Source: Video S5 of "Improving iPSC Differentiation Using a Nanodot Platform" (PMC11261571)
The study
The authors differentiate human induced pluripotent stem cells (iPSCs) towards cardiomyocytes, use gene expression of cells grown on nanodot arrays of increasing diameter to pick small-molecule drugs from a database, and test these drugs during differentiation.

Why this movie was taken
It is one of five recordings, one per condition (standard protocol alone, BRD K98, NSC-663284, carmofur, KPT-330), made to look at function of the cultures. Here T0104 iPSCs went through the standard CHIR/IWR protocol (CHIR 99021 on day 0 to 1, IWR on day 3 to 5), with 0.1 µM KPT-330 added from day 5 to day 7. Single bright-field view, no fluorescent marker. The recording day is probably about day 21, but is not stated outright for this movie. Frame interval, playback speed and scale are not given.

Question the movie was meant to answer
Do the cell clumps show spontaneous beating, and if so, where and over how much of the field?

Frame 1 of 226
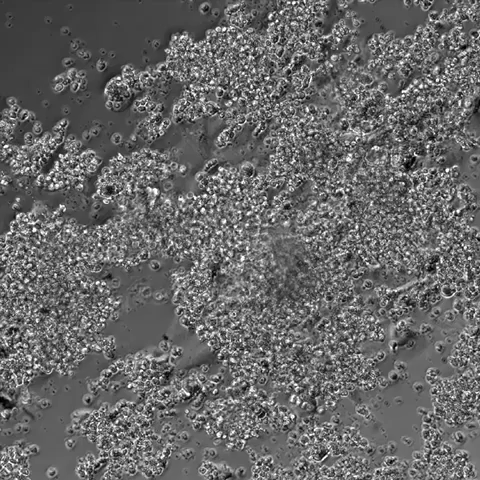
This culture is a human iPSC population pushed toward heart muscle. CHIR inhibits GSK3 and so turns on Wnt signalling, which drives the cells toward mesoderm; IWR then stabilises Axin and shuts Wnt down, favouring cardiac fate. KPT-330 blocks the nuclear exporter XPO1, trapping cargo proteins in the nucleus just as cardiac progenitors would be specified. In successful cultures of this kind, cardiomyocytes depolarise spontaneously, calcium entry triggers further release from the sarcoplasmic reticulum, sarcomeres shorten, and gap junctions pass the excitation to neighbours. A coupled clump therefore twitches together and tugs on passive cells attached to it. The movie asks whether such contraction occurs here, and how far it spreads.

At this moment the cells form irregular, partly connected aggregates separated by sparsely occupied substrate, rather than a continuous sheet. Most visible cells are small, round and refractile, and many lie loose in the gaps, which suggests substantial detachment or death, possibly from drug toxicity, although bright field alone cannot establish viability or cause. A denser, blurred patch in the central aggregate is probably thicker tissue out of focus, and a few elongated strands beside the right-hand aggregates may be stretched cells or matrix that could transmit force. Neither cardiac identity nor beating can be judged from one still frame.

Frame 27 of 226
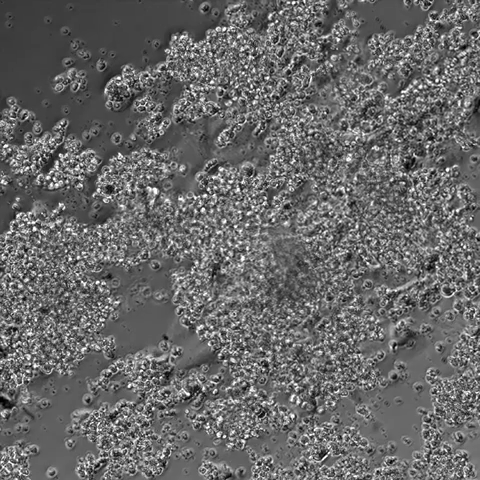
The left-hand aggregate is finishing a contraction as the movie starts, so at least part of this culture beats. Its cells, the bridge and the small clusters above it are drawn together in the first frames, begin to ease apart at about frame 11 and lie at rest by about frame 16. The dark cell above the bridge travels roughly an eighth of a cell width away from the aggregate. This is what relaxation should look like, as calcium is pumped back into the sarcoplasmic reticulum, cross-bridges release and stretched neighbours recoil.

The main mass does not share this movement. It stays still until about frame 26, when its right-hand edge starts to move inward and the central patch starts toward it from the other side. The shifts are small, but neighbouring cells move as a block while isolated cells outside the clumps hold still, which neither a focus change nor compression would produce. The two tissues therefore seem to contract at different times; whether each does so rhythmically needs a repeat.

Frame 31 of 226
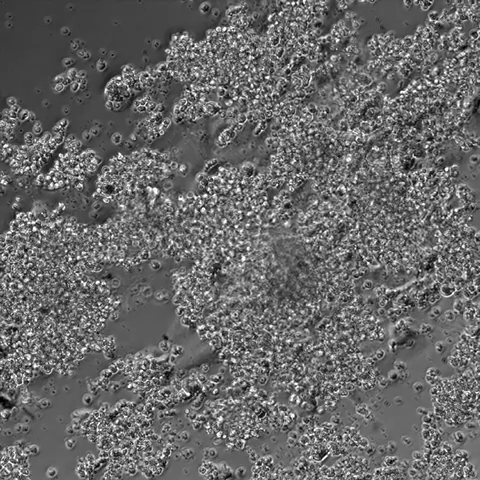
The main mass is contracting. Between these frames its right-hand tissue moves inward, the central patch and the margin facing the cell-free gap move the opposite way to meet it, and the upper right tissue is drawn in too, by up to roughly a quarter of a cell width at the edges. Motion that converges on the interior from several sides is what shortening sarcomeres produce. The widely separated parts set off within about two frames of each other, so excitation probably spreads through this tissue quickly, as gap-junction coupling would allow.

The force reaches passive parts. The long pale strand and large round cell near the right margin are carried inward, the thin sheet at the lower end of the gap is pulled toward the mass, and loose cells in the gap nearest the margin shift with it. Those loose cells must be tied to the mass, probably by matrix or a thin cell layer. The left-hand aggregate stays at rest; only its bridge is tugged slightly toward the main mass.

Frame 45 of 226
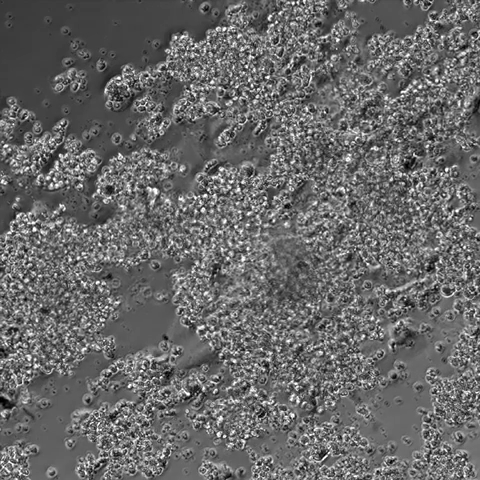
The main mass reaches its shortest at about frames 32 to 36 and then relaxes. By frame 45 the right-hand tissue is more than halfway back out, while the central patch has returned only about a quarter of its way. The cells in the dense right-hand tissue are thus really displaced; their rearranged pattern is a contraction and not only compression, although detail across the field is also refreshed in one step at frame 32.

At about frame 43, while the main mass is still lengthening, the left-hand aggregate starts a second contraction: the dark cell and bright pair beside the bridge are drawn toward it. The main beat at frame 26 had no immediate counterpart on the left, and the delay of some 17 frames is too long for conduction across a field whose main mass starts almost together. The simplest reading is two groups of cardiomyocytes with separate pacemakers and no effective electrical link. The bridge joins them physically, but probably lacks enough coupled, excitable cells to carry the impulse.

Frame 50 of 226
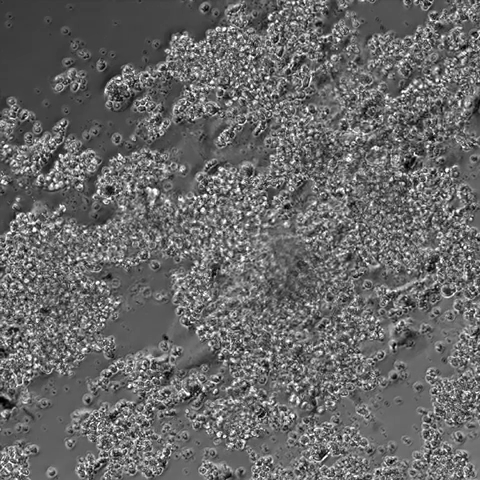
The two tissues are in opposite phases: the main mass lengthens while the left-hand aggregate shortens. In the main mass the central patch returns from about three-quarters to about a quarter of its full displacement, and the right-hand tissue, already ahead, is close to rest. Cells there move outward together, the shared release expected as calcium is removed and passive neighbours pull the tissue back to length.

On the left, the dark cell above the bridge is carried further toward the aggregate and reaches its full excursion by about frame 50, with the bright pair following. This excursion is about half the size of that at the main mass's right-hand edge. Fewer contractile cells, a stiffer attachment to the substrate or a thicker load of passive cells could each make it smaller. Contraction on the left with relaxation on the right supports independent excitation of the two groups.

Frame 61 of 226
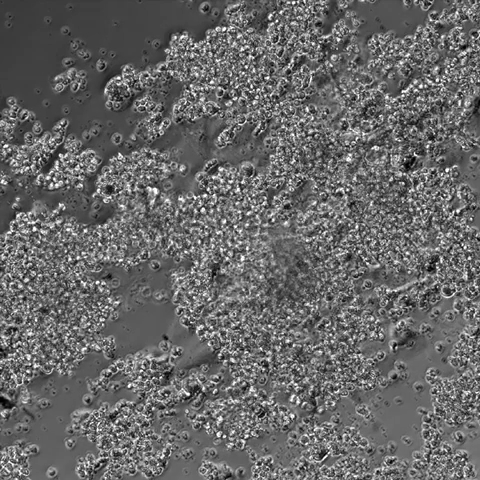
The left-hand aggregate holds its contraction to about frame 55 and then relaxes, so its texture change is real movement. The dark cell above the bridge moves back away from the aggregate and is almost at its resting place by frame 61, as are the bridge and bright pair. The previous release began near frame 11 and this one some 45 frames later, the first sign that the left-hand tissue beats repeatedly.

The main mass completes its own relaxation over the same interval and settles. Its right-hand landmarks and central patch come back close to where they lay before frame 26, which marks an elastic cycle of pull and recoil, not cells crawling or detaching. Strands in the upper right tissue sharpen in one step at frame 61 without moving, and that sharpening is compression. The culture therefore contains living, contracting cardiomyocytes in at least two places, even though most of its cells look rounded.

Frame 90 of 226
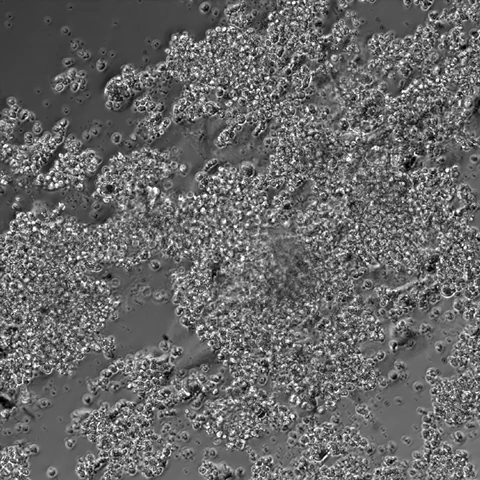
Both beating tissues are at rest together, the first long diastole shared by the two. The dark cell and bright pair by the bridge, the gap margins, the central patch and the right-hand landmarks keep their places apart from a very slow drift, and no group shortens. After the movements before frame 61, this quiet is a pause between beats, not a sign that the tissue cannot contract.

In human iPSC-derived cardiomyocytes generally, the pause ends when the membrane drifts slowly to threshold, through pacemaker current and calcium leaking from the sarcoplasmic reticulum, and the fastest cells then fire the rest. Bright field shows none of that. The main mass has now been relaxed for longer than its contraction lasted, so its cycle is dominated by rest. At ordinary video rate this interval would be about one second, an unremarkable gap for such cells; single iPSC-derived cardiomyocytes in one study rested for roughly 0.4 to 4 s between beats (PMC3984432).

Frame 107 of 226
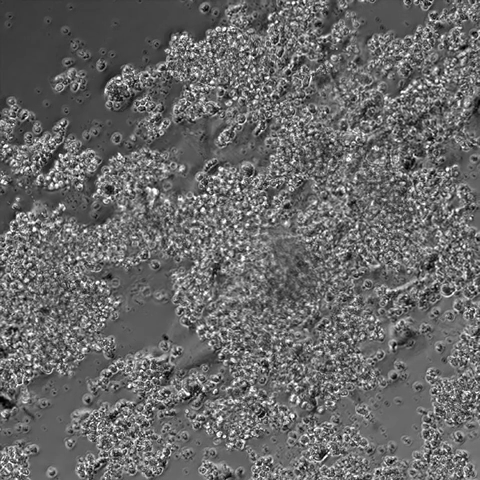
Both tissues beat in this interval, the left first. The left-hand aggregate begins to shorten at about frame 92, holds its shortened state for about a dozen frames and is starting to let go by frame 106 to 107. The main mass starts to contract at about frame 105 to 106 and has covered roughly half of its inward travel by frame 107; the softer detail seen then accompanies real movement.

Each tissue now has a repeat. The main mass fires again about 79 frames after its onset at frame 26, and the left about 49 frames after its onset at frame 43. The left was at rest when the main mass fired the first time and is contracted now, so neither beat has a fixed place in the other's cycle. The bridge shows the mechanics: it is first pulled toward the left aggregate, then starts back toward the main mass as that begins to shorten. Force crosses it, but excitation apparently does not.

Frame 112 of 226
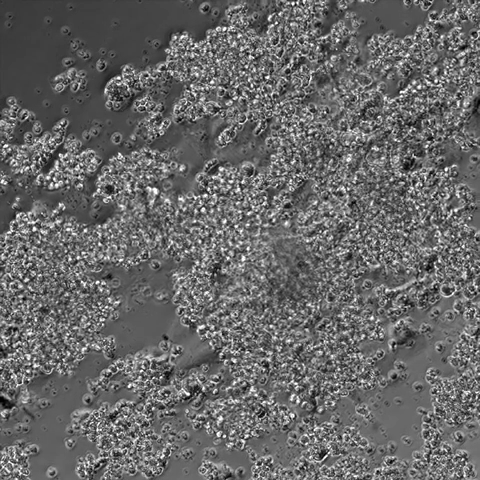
The main mass completes its shortening while the left-hand aggregate relaxes, so the two pull in opposite senses across the bridge. In the dense right-hand tissue the dark cell and the curved strand above the bright cell move inward, and the right-hand edge reaches its full excursion, roughly a quarter of a cell width, by frame 112. The bright cell shifts much less. It lies toward the interior on which the surrounding tissue converges, so its stillness reflects balanced pulls and not absence of force.

On the left, the dark cell above the bridge returns to its resting place. The bridge, released on one side and pulled on the other, is drawn toward the main mass. The size and direction of the movement repeat the first main beat closely, as expected when the same cells are excited over the same path each time. The long pale strand and large round cell near the margin are carried along again.

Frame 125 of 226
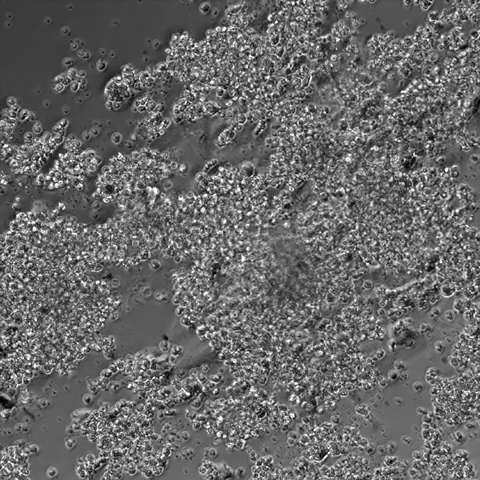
The main mass holds its contraction and then relaxes. The right-hand tissue begins to lengthen by about frame 116 and has made most of its return by frame 125, whereas the central patch is still near its full displacement at frame 118 and keeps about two-thirds of it at the end. The same order appeared after the first beat. Regional differences in action potential or calcium removal could explain it, as could mechanics alone, with the thick patch held inward by cells that are slower to let go.

The clearer strands above the bright cell therefore sit within tissue that is recoiling, although the crispness gained in one step at frame 121 is only compression. The left-hand aggregate and bridge stay at rest throughout, having finished their beat before this one peaked. A complete contraction and recovery of the main mass that leaves the left aggregate unexcited again points to separate pacemakers.

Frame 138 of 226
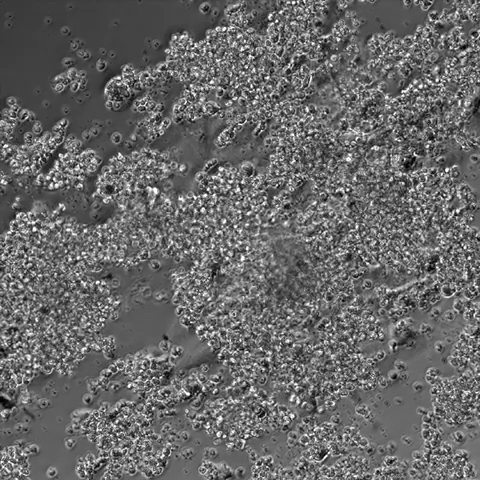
The main mass finishes relaxing and the left-hand aggregate begins its next beat. The thick central patch, still displaced toward the right-hand tissue at first, slides back and is close to rest by about frame 131, with the dark cell on its left flank and the margin facing the cell-free gap returning in the same direction. The patch is therefore part of the tissue that is moved by each beat, although bright field cannot show whether its own cells contract or are carried by their neighbours.

From about frame 137 the dark cell above the bridge starts toward the left aggregate again, some 45 frames after the previous onset there at frame 92. The main mass does not answer by frame 138. The left-hand pacemaker thus fires with a fairly steady, shorter interval than the main mass, and the two rhythms slide past each other.

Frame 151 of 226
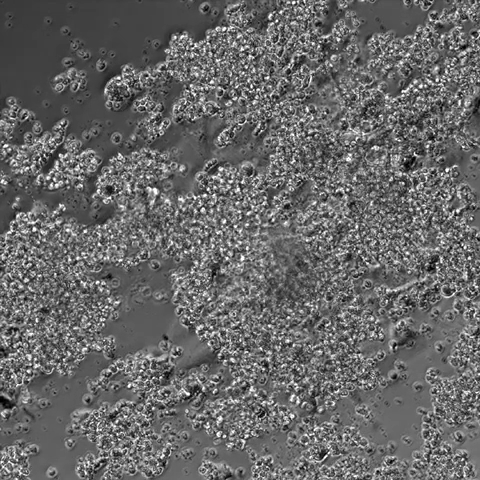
The left-hand aggregate contracts alone while the main mass rests. The clusters above the bridge are drawn toward the aggregate, the lower left cells move inward to meet them, and the excursion is full by about frame 145; by frame 150 to 151 it is just starting to ease. Because the main mass is relaxed throughout, this interval shows the left beat's own territory: the aggregate, the bridge and the neighbouring clusters, ending near the right-hand end of the bridge.

Beyond that line the central patch, the right-hand tissue, the thin sheet at the gap's lower end and the gap's right-hand margin stay still. The sheet and margin moved with the main beats, so they can be pulled, but the left contraction does not reach them. The left onsets so far, at about frames 43, 92 and 137, are 45 to 49 frames apart, which is the regularity expected of spontaneous pacemaking.

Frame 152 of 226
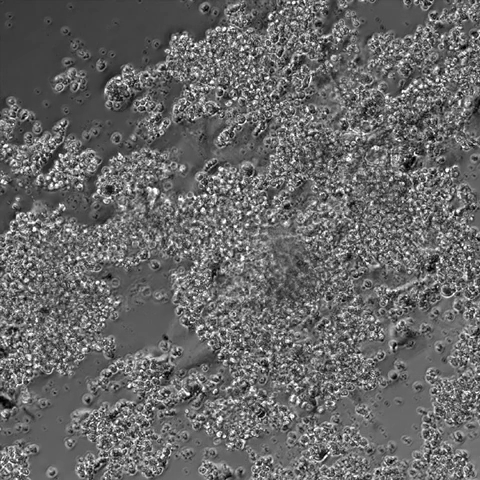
The dense right-hand tissue is between beats in this single-frame step. Its texture becomes crisper all at once, but the bright cell, the dark cell to its right and the strand above them do not move. This is a compression refresh and differs clearly from the main mass's real contractions, in which the same landmarks travelled inward over about six frames and returned over fifteen or more.

On the left the aggregate is relaxing. The dark cell above the bridge slips a little further away from it in this step, continuing a release that had begun a frame or two before. The shape of such a movement is informative: shortening is quick because calcium released from the sarcoplasmic reticulum reaches many cells almost together, whereas lengthening has to wait for that calcium to be pumped away.

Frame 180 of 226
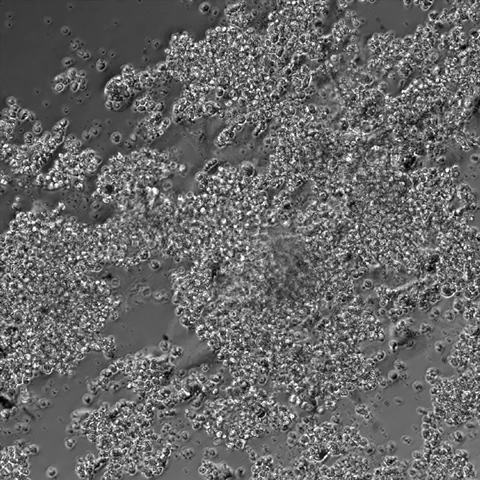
The left-hand aggregate completes its relaxation and both tissues then rest. The dark cell above the bridge moves back to its place within the first few frames, by about frame 156, and from then to frame 180 neither the left-hand cells nor the main mass shortens. The gap margins, central patch and right-hand landmarks keep their positions.

This is the second long rest shared by the two tissues, and it comes about because their separate rhythms happen to leave a common pause. The main mass has now been relaxed for about 50 frames since finishing its second beat, a rest similar in length to the one before that beat. The return of every landmark close to its former resting place after each contraction argues that the cells stay attached to one another, despite their rounded outlines. Steady spontaneous rhythms of this kind require living cells with working membranes, calcium stores and sarcomeres.

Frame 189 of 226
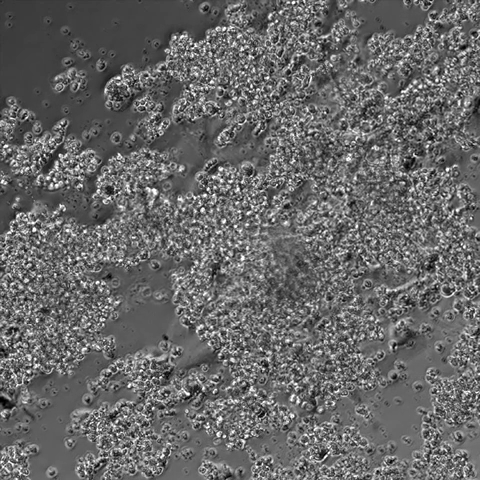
The left-hand aggregate contracts again, and the main mass starts just behind it. From about frame 183 the cells by the bridge are drawn toward the left aggregate, with most of the excursion reached by frame 187 and held to frame 189, so the dark spots that stand out there lie in shortening tissue. The onset is about 45 to 46 frames after the last one on the left. The main mass begins to move inward at about frame 188 to 189, some 83 frames after its second onset.

The short lead of about five frames could suggest that the left beat triggered the main one, but earlier beats do not support this. Before the second main beat the left led by about 13 frames, and before the first it had not fired for at least 25. Left contractions at frames 43 and 137 were followed by no main beat. The near coincidence is therefore probably two independent rhythms drifting past each other.

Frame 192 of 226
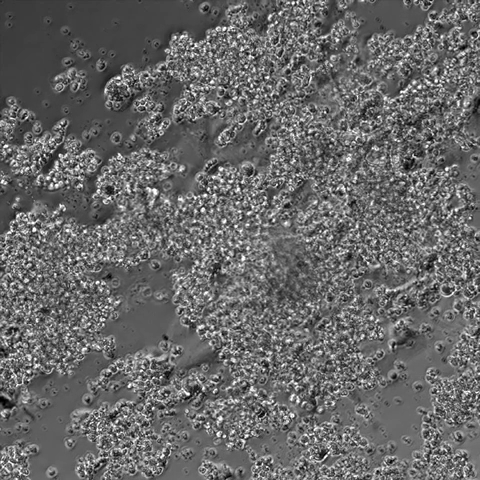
The main mass is contracting in these consecutive frames. The right-hand edge goes from roughly a quarter to more than four-fifths of its full inward travel, the dark cell and curved strand beside the bright cell move with it, and the central patch advances to meet them. The gain in speed and its direction match the two earlier main beats, so the same coupled tissue has fired for a third time. The abrupt crispness changes seen at other moments lack this progressive travel.

The left-hand aggregate is still fully shortened, so both tissues are contracted at once and the bridge is loaded from both sides. If playback is near ordinary video rate, the main mass takes about 0.2 s to shorten, which lies within the 0.16 to 0.45 s measured for single human iPSC-derived cardiomyocytes (PMC3984432). The rounded cells in this tissue evidently can transmit force to their neighbours.

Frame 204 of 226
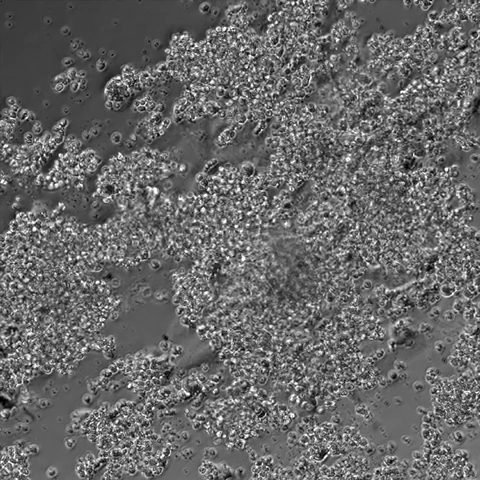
The main mass reaches its shortest at about frame 195 to 196 and begins to lengthen, while the left-hand aggregate lets go completely. The dark cell above the bridge returns to its resting place between about frames 196 and 202. By frame 204 the main mass's right-hand edge has gone nearly half of the way back, whereas the central patch has barely moved, the same order of relaxation as in the earlier beats.

As the left releases while the main mass is still shortened, the bridge is drawn toward the main mass. Cells along the free edges still bulge as separate spheres, which I had no reason to expect in tissue that pulls so consistently. Adhesion must be strong enough to carry force, whatever the rounding means. In cardiac tissue generally, cadherin junctions do this and help stabilise the gap junctions that carry excitation; bright field shows neither, so the failure of the two rhythms to merge cannot be assigned to either junction.

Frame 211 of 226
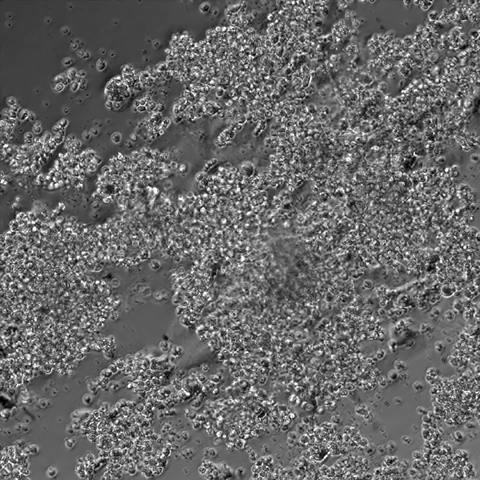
The main mass relaxes through most of its third beat. The dense right-hand tissue slides back outward and is nearly at rest by frame 211, with the dark cell and long pale strand returning, and the central patch follows, keeping about a quarter of its displacement. The left-hand aggregate is at rest. The changing cell pattern here is recoil, as the load of stretched neighbours lengthens the muscle cells again.

The drug's timing fits working muscle. If this is about day 21, KPT-330 was removed some two weeks earlier. After wash-out in a human bone-cancer cell line, the concentration needed for half-maximal block of export rose from 0.01 µM to 0.5 µM within a day and above 10 µM by four days (PMC4811503), so 0.1 µM has probably stopped acting directly. Whatever exposure from day 5 to day 7 did to progenitors, it left cells here able to become contractile. Whether there are more or fewer of them than without the drug needs the matched control.

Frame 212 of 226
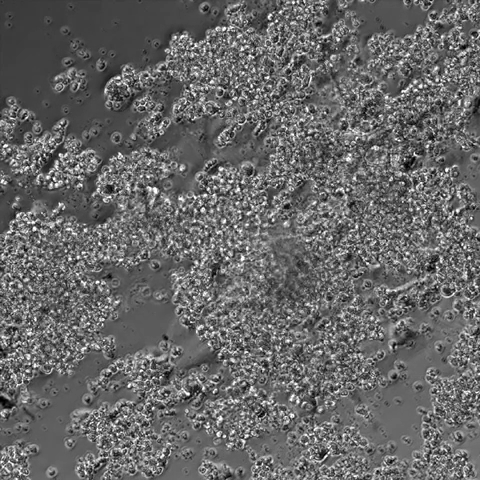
The main mass is ending its relaxation, and the sharpening in this single-frame step is not a beat. The crowded cells become crisp all at once, but the bright cell, the dark cell and the long pale strand move hardly at all; only a last trace of outward recoil remains in the central patch.

Such sharpening has come about every thirty frames, at 32, 61, 92, 121, 152, 181 and now 212, as when compressed video is refreshed, and it can pass for a rhythm. The tissue's own rhythms are different. The main mass started to contract at about frames 26, 105 and 188, and the left aggregate at about 43, 92, 137 and 183, each time with cells travelling progressively inward over several frames and then recoiling. The regular sharpening should therefore be set aside, but the displacements between refreshes are contraction.

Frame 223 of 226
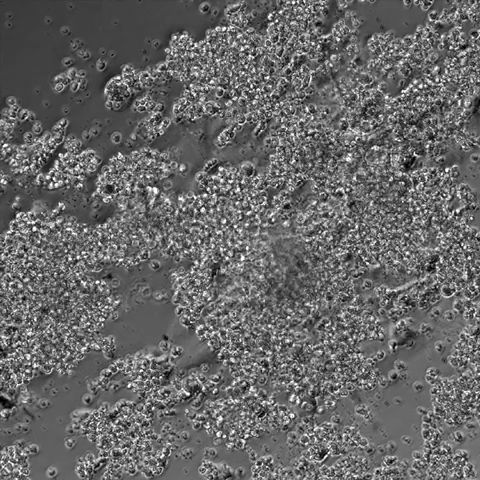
Both beating tissues end the recording at rest. The central patch, the dark cell on its flank, the right-hand strand and round cell, and the cells by the bridge all lie near their resting places, without a new contraction in this interval. The left has been quiet for about 20 frames, still within its usual pause, so this is diastole and not failure.

Over the recording the main mass contracted three times, at intervals of 79 and 83 frames, and the left-hand aggregate started four contractions 45 to 49 frames apart, besides the one under way in the first frames. Both rhythms are fairly regular, and their phases drift. The early suspicion of activity in the right-hand tissue was right and too narrow. The lower aggregates and the isolated cells near the upper left show no beat of their own. Calcium or voltage imaging would show where each rhythm starts and where conduction stops; troponin staining would show whether the silent clumps contain cardiomyocytes.

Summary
This culture contains cardiomyocytes that beat spontaneously. CHIR and IWR switched Wnt signalling on and then off, and KPT-330 blocked XPO1-dependent nuclear export during early cardiac specification; contractile tissue formed nonetheless.

Two tissues beat on separate rhythms. The main mass (central patch, dense right-hand tissue and the upper tissue) starts to contract at about frames 26, 105 and 188. Its edges move inward by up to roughly a quarter of a cell width in about six frames, hold, and are back near rest about 25 frames after onset. The left-hand aggregate, with its bridge and the clusters above, is already contracted at frame 1 and starts again at about frames 43, 92, 137 and 183, with about half that excursion. Between beats both tissues rest. The main mass pulls the gap margin, the thin sheet, the strand near the right margin and nearby loose cells; all recoil afterwards. One-step sharpening about every thirty frames (32, 61, 92, 121, 152, 181, 212) is compression and moves no cells.

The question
Yes, the clumps beat, over most of the field. Roughly 70% of the cell-covered area moves with a beat: just over half with the main mass and a little under a fifth with the left-hand aggregate. This includes passive tissue that is merely pulled. The lower aggregates and the isolated cells near the upper left do not beat visibly.

The intervals are 79 and 83 frames for the main mass and 45 to 49 for the left. If playback is 25 to 30 frames per second, that is about 18 to 23 and 31 to 40 beats per minute, within the 12 to 66 per minute measured for single human iPSC-derived cardiomyocytes (PMC3984432); the true frame interval is unknown. Among the companion recordings, identified by file order, the same measure finds small local beating with the standard protocol, none with BRD K98, and widespread beating with NSC-663284 and carmofur. One field each, possibly at different scales, cannot establish a drug effect, and motion does not measure the fraction of cardiomyocytes.

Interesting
First, two rhythms coexist although a bridge of tissue joins them. The left led the main beat by about 5 frames once and 13 once, but had not fired for at least 25 before the first, and two left beats (43, 137) had no main reply. I am confident of the timing, and moderately confident that excitation does not cross the bridge. Voltage or calcium imaging across it, with connexin 43 and troponin T staining, would test this; pacing one side would test capture of the other.

Second, the right-hand edge relaxes about four frames before the central patch in all three beats. This could reflect regional action potential or calcium differences, or only the mechanical load. Simultaneous calcium and motion imaging would separate them.

Third, loose round cells in the gap are dragged with the main mass's margin and return, most strongly nearest to it. The elastic return suggests that matrix or a thin cell layer tethers them, and fluid flow alone would be unlikely to bring them back. I am confident of the motion, less so of the tether. Fibronectin and vimentin staining, or cutting the sheet, would test it. Many cells remain rounded even within beating tissue; a viability dye with troponin staining would show which of them are live muscle.

